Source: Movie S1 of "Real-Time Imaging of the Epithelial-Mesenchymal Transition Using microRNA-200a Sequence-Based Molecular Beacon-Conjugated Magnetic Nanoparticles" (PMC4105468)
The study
The authors build a fluorescent probe intended to report the epithelial-mesenchymal transition (EMT) in live cells. A molecular beacon carrying the miR-200a sequence, designed to bind ZEB1 mRNA, is attached to PEG-coated magnetic nanoparticles and tested in cultured cells.

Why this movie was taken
It is the live-cell test of the probe. NMuMG cells (normal mouse mammary epithelium) on a glass-bottom dish were incubated with the particles (20 µg/ml, 30 min, 0.2% serum), then TGF-β1 (10 ng/ml) was added to induce EMT. Single panel, confocal, 20×/0.5 objective. Grey appears to be transmitted light. Green is FITC in the nanoparticles. Pink/magenta, by the paper's usual colouring, is Cy5 on the beacon, which is quenched unless the beacon hybridises to a matching sequence. Imaging lasted up to 20 min after TGF-β1; frame interval is not stated, and no clock or scale bar is visible in the frames shown.

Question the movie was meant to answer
How do the beacon signal, the particles, and the shape and contacts of the cells behave over time after TGF-β1 is added?

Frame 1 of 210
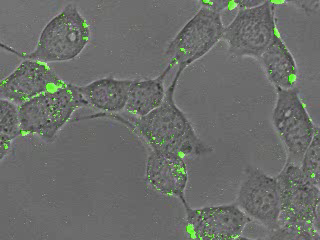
These are NMuMG mammary epithelial cells, which normally hold together as sheets through E-cadherin junctions while the miR-200 family restrains ZEB1. The restraint is not absolute: in other work NMuMG cells contain readily detectable ZEB1 protein, which TGF-β1 raises only slightly over two days (PMC2806300). TGF-β1 activates its receptors and Smad2/3. ZEB1 in turn represses E-cadherin and the miR-200 genes, so the two inhibitors form a switch between epithelial and mesenchymal states. The beacon borrows the miR-200a sequence to bind ZEB1 mRNA; hybridisation should separate Cy5 from its quencher. FITC reports only where the particles are.

At the start the cells are sparse, joined in chains and small clusters around bare substrate. Several are already tapered or linked by long thin processes, so elongation alone cannot be credited to TGF-β1. Particle loading is uneven: FITC lies in large clumps along free edges and cell-cell borders, probably aggregates stuck to the surface, and in small puncta within cell outlines, which fits endocytic uptake, although one optical view cannot prove they are inside. Cy5 is at most faint specks, consistent with a mostly closed beacon, little accessible ZEB1 mRNA, or probe trapped in endosomes away from cytosolic mRNA. In 20 minutes Smad signalling can begin, but NMuMG cells show visible EMT only within about a day and complete it in about three (PMC3267767), so any early Cy5 rise will need careful reading.

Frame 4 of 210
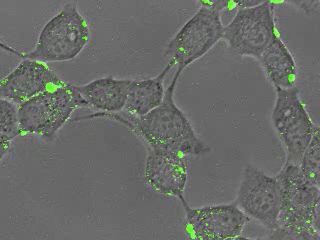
The cells have kept their shape and contacts. The chains, the thin processes and the free edges are essentially where they were, so there is no sign yet of junctions opening or of new protrusion. If the movie spans the full 20 minutes evenly, under 20 seconds have passed. That is enough for ligand-bound receptors to begin phosphorylating Smads, but not for new ZEB1 mRNA to build up, and Cy5 shows no clear rise.

The large FITC aggregates at cell borders stay put, as expected if they are stuck to membrane or wedged between neighbours. The fine puncta in the cytoplasm of the heavily loaded cell beside the largest aggregate show a different pattern, but only one new image has been recorded since the start and the opening images are unevenly compressed, so single puncta cannot be followed across it. Endosomes being jostled or carried along microtubules would fit, and so would simple image noise; uptake is not yet shown by this change.

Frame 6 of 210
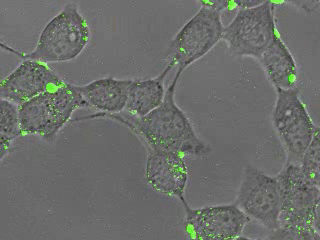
The epithelial cells hold their shape, processes and contacts, so TGF-β1 has produced no visible loosening so far. Large FITC aggregates still sit at the same borders and free edges. The fine puncta of the heavily loaded cell stay within the same cytoplasmic patch beside the nucleus, largely sparing the nuclear area, while their pattern within that patch differs again. Confinement to a perinuclear patch fits endosomes held near the cell centre. Short back-and-forth runs on microtubules are a guess, because this is only the next recorded image and individual puncta cannot be matched across it. The field itself has not shifted, so stage drift does not explain the change, though image noise may.

Pale specks persist among the FITC puncta in the rounded cell of the central chain, possibly some Cy5 on particles, but they do not clearly increase. Nothing here yet reports ZEB1 induction.

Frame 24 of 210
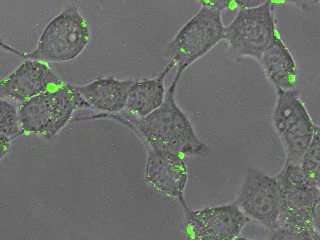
The epithelial cells are remodelling small stretches of their margins while keeping the chain intact. The dark, ruffled foot of the triangular cell in the central chain changes outline, and the lower tip of the heavily loaded cell draws in slightly, but its neighbours stay attached and the long processes persist. Actin turnover probably drives this. Non-transcriptional TGF-β signalling through Rho-family GTPases can act within minutes in other work, but resting cells also ruffle, and without an untreated control neither can be chosen.

FITC puncta keep reshuffling beside the nucleus of the heavily loaded cell without leaving that region, while the large aggregate at its border stays fixed. This persistence strengthens the reading of endosomal traffic, although small focus changes still contribute. Cy5 remains at faint, flickering specks with no sustained rise. If the frames span 20 minutes evenly, about two minutes have passed, probably too early for appreciable new ZEB1 mRNA.

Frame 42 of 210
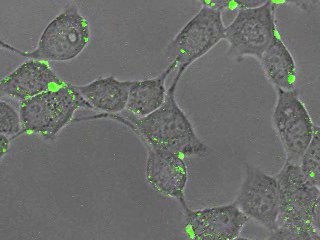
The heavily loaded cell is drawing in the corner that faces its lower neighbour. The FITC clump on that corner travels gradually inward with the margin while more distant cells stay in place, so this is local movement rather than drift. The thin link to the neighbour lengthens but does not break, which suggests that cortical actomyosin is pulling against an adhesion that holds. This refines the earlier view of fixed aggregates: this one probably sticks to the cell surface and is carried by it. The border with the upper neighbour stays closed, so the movement is not cell scattering.

Elsewhere, small free edges reshape, including the ruffled margin of the upper chain cell, but this could equally be basal motility. FITC puncta keep reshuffling beside the nucleus, among dark vesicle-like granules, without a net outward or nuclear shift. Cy5 specks only flicker. At about four minutes, if the frames are evenly spaced, cell mechanics are visibly active, but nothing reports ZEB1 induction.

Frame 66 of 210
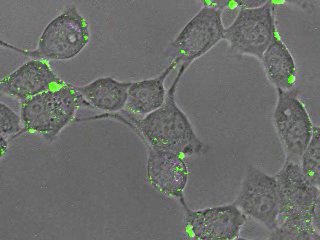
The first sustained Cy5 signal now appears, so some beacons have probably separated from their quencher. It builds in the later part of this interval as a patch in the cytoplasm of the isolated upper-left cell, among granules in the rounded chain cell, and more weakly in the heavily loaded cell's perinuclear vesicle field. FITC does not rise in parallel, so extra particle uptake is an unlikely cause.

The punctate, cytoplasmic pattern fits beacons in or near endosomes. They may be binding ZEB1 mRNA already present, but nuclease cleavage or acid-driven opening in endosomes could also unquench Cy5, and a focus change could contribute. At about six minutes, if frames are evenly spaced, newly made ZEB1 mRNA is an unlikely sole source.

Cell contacts hold. The heavily loaded cell's corner creeps slightly further inward, while the triangular cell's foot gathers into a dark knot, probably through local actin remodelling. Beacon signal thus rises without visible scattering.

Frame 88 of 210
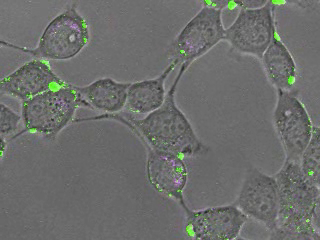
The beacon signal is spreading and strengthening cell by cell, while the main body of the epithelial chain stays connected. Cy5 intensifies gradually in the isolated cell and the rounded chain cell, becomes clear among the heavily loaded cell's dark vesicles, and newly appears in the cytoplasm at the lower end of the upper chain cell. Such persistence in several cells makes flicker an unlikely explanation.

Particle load does not predict opening: cells at the lower right carry many FITC puncta but show little Cy5, and the isolated cell's Cy5 patch contains little FITC. In the heavily loaded cell, FITC puncta thin out as Cy5 rises. FITC dims in acid, and particles taken up by other epithelial cells acidify within a few minutes of internalisation (PMC2699028), so this may mark endosomes maturing, with beacons opened or cleaved there; beacon shed from particles and bound to ZEB1 mRNA is also possible, as is bleaching or a focus change. Both compartments are cytoplasmic, so the signal's exclusion from nuclei does not decide between them.

The small chain cell's process toward the upper chain cell has a fainter tip and may be starting to draw back. The triangular cell's dark knot keeps its size while the ruffle beyond it comes and goes, which suggests local actin turnover rather than EMT.

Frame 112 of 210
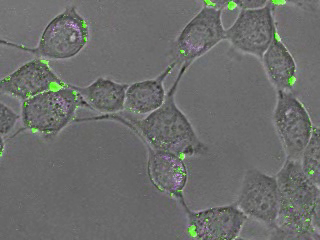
More beacons are probably opening, mostly in the same cytoplasmic pockets rather than throughout the cells. In the isolated cell, Cy5 fills out from a patch into a crescent hugging one side of the nucleus. It also becomes denser in the rounded chain cell and holds among the heavily loaded cell's dark vesicles. Faint specks now show in the clump-bearing cell below the chain, and a faint haze in the triangular cell above its foot. Growth within a perinuclear zone favours beacons gathered in or near late endosomes, where acid or nucleases could unquench Cy5. ZEB1 mRNA binding remains possible, but freely diffusing beacon-mRNA complexes would probably spread more widely. Neighbours with abundant FITC puncta still show little Cy5, so cells appear to differ in how they process the particles or in available target.

One contact is giving way: the process that the small chain cell sends to the upper chain cell draws back, its FITC puncta shift about a fifth of the way toward the cell body, and its tip no longer clearly reaches the other cell. The clump-bearing cell also pulls its clump side slightly inward. Cortical contraction would explain both, while the broad cell borders hold. About eleven minutes in, if frames are evenly spaced, cells are retracting rather than elongating, so the beacon signal still runs ahead of any EMT-like shape change.

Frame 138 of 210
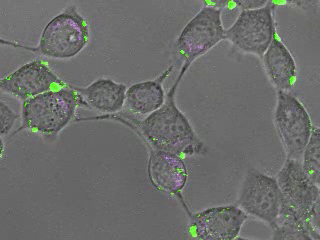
Beacon opening is slowing in the cells that showed it first, but the triangular cell now joins them. Cy5 gains little in the isolated cell's perinuclear crescent and the rounded chain cell, and holds among the heavily loaded cell's dark vesicles and at the lower end of the upper chain cell. Above the triangular cell's foot, a faint haze grows into a clear patch, and the small chain cell next to it shows a weaker trace. A near-plateau in fixed pockets fits a limited endosomal probe pool already unquenched in each early cell, though saturation of beacon by existing ZEB1 mRNA, or bleaching balancing new opening, could look the same.

Fine FITC puncta become sparser, notably in the lower-right cells, while large surface clumps persist; acidification could explain this, as could focus shift or bleaching.

The cells round up and let go of some neighbours. The isolated cell draws its lower edge away from the upper neighbour of the heavily loaded cell, so a clear strip of substrate opens where they nearly touched. The small chain cell's process, now free at its tip, keeps shortening, and its partner becomes a smoother dome. Cortical contraction after loss of adhesion probably drives this. It is rounding rather than elongation, so it is not evidence of EMT, and the broad chain borders still hold.

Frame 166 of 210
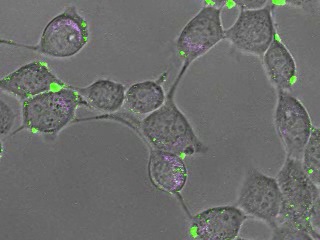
Beacon opening is still reaching late cells while the early responders peak. Faint Cy5 specks become persistent in the cytoplasm of the elongated cell in the right-hand chain and slightly clearer above the triangular cell's foot. The rounded chain cell and the heavily loaded cell brighten briefly partway through the interval and fall back, and the isolated cell keeps its perinuclear crescent with little growth. Staggered onset fits cells delivering particles to acidic or degradative endosomes at different times, though differing ZEB1 mRNA or a focus shift could contribute.

Rounding and release continue. The small chain cell withdraws its freed process to a short, blunt spike, with FITC puncta along it probably carried back on the membrane. The isolated cell pulls further from the neighbour below it, and the two small chain cells begin to part at the upper end of their shared border. Loss of adhesion followed by actomyosin contraction is likely. These cells separate by shrinking back in place rather than by crawling apart, so this is not scattering. The triangular cell's dark foot has a rounder outline with a ruffle beyond it, continuing its local actin remodelling.

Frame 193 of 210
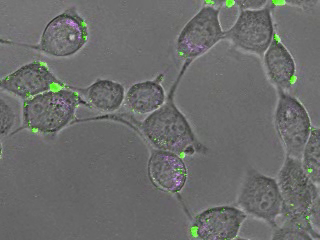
Beacon opening has largely stalled, leaving Cy5 in perinuclear pockets in the isolated cell, the rounded chain cell, the lower end of the upper chain cell, the triangular cell and among the heavily loaded cell's dark vesicles. The signal dims somewhat in the heavily loaded and isolated cells, while the elongated right-hand cell's specks persist without clear strengthening. About 18 minutes in, if frames are evenly spaced, continuing ZEB1 induction would more likely give a rising signal. A finite endosomal probe pool fits better, with bleaching or a slight focus change as likely reasons for the dimming; saturated target remains possible.

The two small chain cells come apart along the upper part of the border they shared: the left one rounds into a smooth disc and its edge draws back from its neighbour. The other pulls in its stubby process a little further, carrying the attached FITC puncta, probably through continuing actomyosin contraction. The link between the rounded chain cell and the clump-bearing cell looks thinner but persists, and the isolated cell stays apart from the cell below it. Large clumps remain on the same margins. Contacts are therefore being lost locally by rounding, while no cell migrates away.

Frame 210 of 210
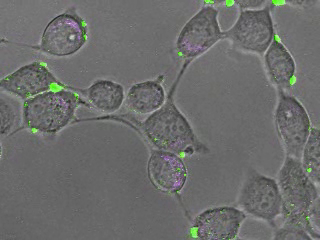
The cells end the movie in a near-steady state, with beacon opening stalled but with several contacts reduced or lost. Cy5 flickers but shows no net gain in the same cytoplasmic pockets of the isolated cell, rounded chain cell, upper chain cell and heavily loaded cell. The two small chain cells now lie beside each other with a thin strip of substrate between their rounded edges. The process on one of them has almost stopped shortening and remains a stub carrying FITC puncta, so its contraction has probably relaxed or met resistance. The thin link below the rounded cell still holds, as does the long border between the heavily loaded cell and its upper neighbour.

Over the roughly 20 minutes, Cy5 rose within minutes in some cells, later in others, and then levelled off, while cells rounded up without migrating or elongating. That timing suggests probe processing in endosomes or binding to ZEB1 mRNA already present, more than a completed TGF-β1 response; NMuMG cells contain detectable ZEB1 protein before treatment in other work (PMC2806300). My preference for a finite endosomal pool remains a guess: a plateau alone cannot separate it from target saturation or bleaching. Untreated cells and a mismatched beacon would be needed to attribute the signal to EMT.

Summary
NMuMG epithelial cells bind the nanoparticles at their surface and probably take some into endosomes. TGF-β1 receptors should signal through Smads to raise ZEB1, but in other work NMuMG cells show EMT only within about a day and complete it in about three (PMC3267767). Times assume even spacing over 20 minutes; the 210 frames hold about 70 distinct images, roughly 17 seconds apart.

At the start, FITC marks large clumps on cell margins and many small puncta, while Cy5 is near background. By about 4 minutes (frame 42), a heavily loaded cell draws in one corner, carrying its clump with it. Sustained Cy5 appears near 6 minutes (frames 60-66) in the isolated, rounded and heavily loaded cells, near 8 (frame 84) in the upper chain cell, and later and more weakly in the triangular and elongated cells. The early cells level off at about 11-14 minutes, and some dim slightly after that. Cy5 stays in cytoplasmic pockets beside nuclei, so beacons are probably opening in or near endosomes. The area of detectable FITC falls to about half.

Meanwhile cells round up and withdraw processes. A small chain cell's process comes off the upper chain cell between about frames 88 and 120 and shrinks to a stub. The isolated cell pulls away from the cell below it, mainly from frame 112 to 166, and the two small chain cells part after about frame 150.

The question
Partly. Cy5 rises in some cells between about frames 60 and 138, then changes little or falls slightly, with many neighbours staying dim. Large FITC clumps stay on their margins, moving only with them, while fine puncta decline. Cells contract and some contacts thin or part, but none migrates away or becomes generally more elongated.

The movie therefore shows that Cy5 becomes brighter in living cells, but not that it reports ZEB1 mRNA or EMT. Nuclease degradation and nonspecific protein binding are known causes of false beacon signal (PMC3502855), and acid opening in endosomes is possible. Without untreated cells and a mismatched beacon, neither Cy5 nor shape change can be credited to TGF-β1.

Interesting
1. Cells round up and retract in several parts of the field, opposite to mesenchymal spreading. Rapid Rho-driven contraction is possible, but low serum, cooling, light damage or particle load could cause it. The rounding is clear; its cause is not. Test by imaging without TGF-β1, without particles or at lower light, and with a ROCK inhibitor.

2. Fine FITC puncta fade even in cells with little Cy5, such as those at the lower right. Acidifying endosomes could dim FITC: beads inside other epithelial cells acidify within 3-4 minutes of internalisation, whereas fusion with late endosomes and lysosomes takes over an hour (PMC2699028). If these smaller particles behaved alike, acid would come before lysosomal degradation, but bleaching and focus shift compete, video compression exaggerates the loss, and clumps may be too bright to show it. I am moderately sure of the fading and unsure of its cause. Test with bafilomycin, a pH-insensitive dye and z-stacks.

3. Cy5 varies between neighbours and does not follow visible FITC load. Cells may differ in endosomal processing or in existing ZEB1 mRNA, since NMuMG cells already contain ZEB1 protein (PMC2806300). The mismatch is fairly clear, though one optical plane undercounts particles. Test with lysosome markers, a nuclease-resistant beacon, and ZEB1 RNA FISH on the same cells.

